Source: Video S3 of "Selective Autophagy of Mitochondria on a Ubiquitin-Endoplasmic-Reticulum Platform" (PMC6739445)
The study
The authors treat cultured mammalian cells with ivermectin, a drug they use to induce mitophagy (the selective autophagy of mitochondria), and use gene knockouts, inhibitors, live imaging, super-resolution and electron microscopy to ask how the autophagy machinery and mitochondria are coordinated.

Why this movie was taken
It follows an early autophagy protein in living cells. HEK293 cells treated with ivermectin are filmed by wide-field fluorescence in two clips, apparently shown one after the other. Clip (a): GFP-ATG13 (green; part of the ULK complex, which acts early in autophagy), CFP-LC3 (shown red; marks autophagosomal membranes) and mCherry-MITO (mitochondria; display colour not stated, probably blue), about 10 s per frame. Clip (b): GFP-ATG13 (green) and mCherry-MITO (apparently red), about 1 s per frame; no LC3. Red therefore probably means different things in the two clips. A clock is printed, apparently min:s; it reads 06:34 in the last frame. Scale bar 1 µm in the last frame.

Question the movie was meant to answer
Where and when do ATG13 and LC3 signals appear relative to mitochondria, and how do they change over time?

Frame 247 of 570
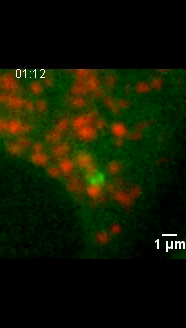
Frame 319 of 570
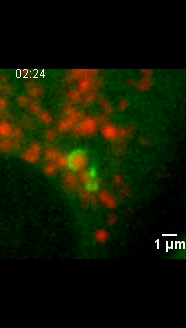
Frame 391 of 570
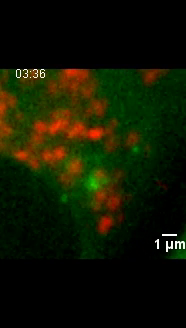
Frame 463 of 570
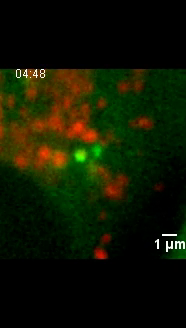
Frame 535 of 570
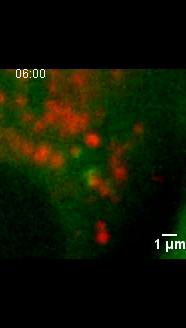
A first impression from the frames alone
ATG13 rings the same mitochondrion three times, then no fourth ring forms; the third looks weaker. Seen: an ATG13 ring or crescent forms near 00:50, 02:30 and 04:20-04:28 and largely disperses between peaks. No fourth ring forms in the last 130 s or so, longer than either earlier interval. By eye the third ring is dimmer than the first two, while the neighbouring focus is very bright at 04:24-04:48, so bleaching is unlikely to explain the whole decline. Established: repeated ATG13 waves have been described in ivermectin-treated cells (PMC8143212), but the background here does not predict them. Inference: this may be a damped relaxation cycle in which ULK recruitment triggers its own release, and each round leaves fewer free binding sites as LC3-bearing membrane covers the cargo. Focus drift contributes some noise, and three cycles on one fragment cannot establish damping.

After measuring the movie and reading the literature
Three autophagy waves hit one mitochondrion, without fading
An early autophagy protein gathers around one damaged mitochondrion three times and then stays away; the third gathering has a lower peak but lasts longer and is not smaller in total, and the source paper already shows these waves.

Two tests the claim needs could not be run: 3D imaging, and LC3 together with ATG13 in this clip. Everything below concerns one mitochondrion and three rounds unless another movie is named.

When a mitochondrion is marked for destruction, the ULK complex, followed here by GFP-ATG13, arrives first and LC3-bearing membrane then closes around the cargo. The first reader saw three ATG13 rings, thought the third weaker, and proposed a damped cycle.

The rounds are real. Tracking the mitochondrion gives three peaks, at 0:50, 2:30 and 4:26, with near-complete loss between and no fourth; a neighbouring mitochondrion is flat. The first trough is as sharp as the first two peaks, so focus alone does not make them, although the second trough is blurrier.

The weakening is true of peak height only: 74, 58.5, 52. The third round lasts longer (44 frames at half height against 29 and 33) and is more all-round, while the first two lie on opposite faces. After correcting for a 14% fall in cytosolic green, area per round is 42, 38.5, 48 or 41, 42.5, 58, depending on background.

Other movies do not show a general fade. In mmc5 the last round is the largest. In clip (a) a late round reaches 51 against an earlier best of 53.5. In mmc6 the last peak is lower, which favours the first reader, and mmc7 shows no rounds. So a lower final round appears in 1 of these 3 events with rounds. Areas in mmc5 vary about tenfold, so rounds are not of fixed size either.

The silence is real but modest. The record ends 128 s after the third peak, against a previous interval of 116 s, and the last 50 s are poorly focused. No rise had begun, but a late fourth round is possible.

All this is largely in print. The source paper describes multiple waves from different regions and Figure 4D shows this mitochondrion with three bouts and an empty end. The same laboratory then measured 17 events, found lengthening delays and modelled LC3 coverage as the brake. The first reader's coverage mechanism is that hypothesis; the added fading is not supported.

I favour sequential recruitment ending at engulfment, but the cause of the stop is untested, and clip (a) counts against a simple coverage brake: ATG13 returned when LC3 already formed a ring. A closing burst on a nearly finished ring fits 2 of 2 events where completion is visible. That is a lead, not a finding.

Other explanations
1. Damped relaxation cycle, each round smaller: about 8%. For: raw heights 74, 58.5, 52; mmc6 later peaks 34, 28, 31, 21 (not bleach-corrected). Against: areas in clip (b); last round largest in mmc5 and nearly maximal in clip (a).

2. Constant ATG13, rings created only by focus or tilt: about 4%. Against: the first trough (frames 262-285) is as sharp (80) as peaks 1 and 2 (80, 80). For a partial contribution: the second trough is blurrier (67) and signal correlates weakly with sharpness (0.27) and with core brightness (0.45). Only 3D imaging can settle it.

3. Photobleaching lowers the third peak: contributes. Cytosolic green falls 14% between peaks 1 and 3 against 30% in peak height; the rest is a longer, broader wave or local background.

4. A fourth wave came after the recording or was lost to defocus: about 20%. For: 128 s is close to the previous 116 s, and published delays lengthen. Against: no rise by frame 569, while earlier waves passed 20% of height 26 and 36 s before their peaks.

5. Mixture or unknown: remainder.

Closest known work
PMC8143212 (opened), same laboratory: 17 ivermectin time courses from spinning-disc z-stacks; its Figure 3A cites wide-field high-rate imaging from the source study. Same: repeated rounds, increasing delays, a model in which LC3 coverage lowers the chance of another round until engulfment ends. Differs: it makes no claim of falling amplitude in the passages read, removed gradual signal decline, and drew peak times from one normal distribution. The first reader already cited this paper. Left as new: only that the third round's area is not smaller in this one event, and that a late round can occur on a near-complete ring.

PMC6739445 (opened): the source, Figure 4D.

PMC4987534 (search result only, not opened): ULK puncta in non-selective autophagy.

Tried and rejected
A constant ATG13 total per round, which clip (b) suggested, is rejected as a general rule: bleach-normalised areas of successive rounds in mmc5 are 0.89, 0.39, 2.73, 1.13, 0.59, 1.49 and 4.05.

Bleed-through: green-on-red slope near zero. Saturation: none in the disc. Repeated frames: only the title card. Bright neighbour: third area still not smaller at 8 px. First mmc6 track ran into the panel label and was replaced by an ubiquitin-ring track; first clip (a) measure used the brightest spot and was replaced by a followed spot. Two deep mmc7 dips in a check shrank or vanished with better tracking, so they were tracking loss.

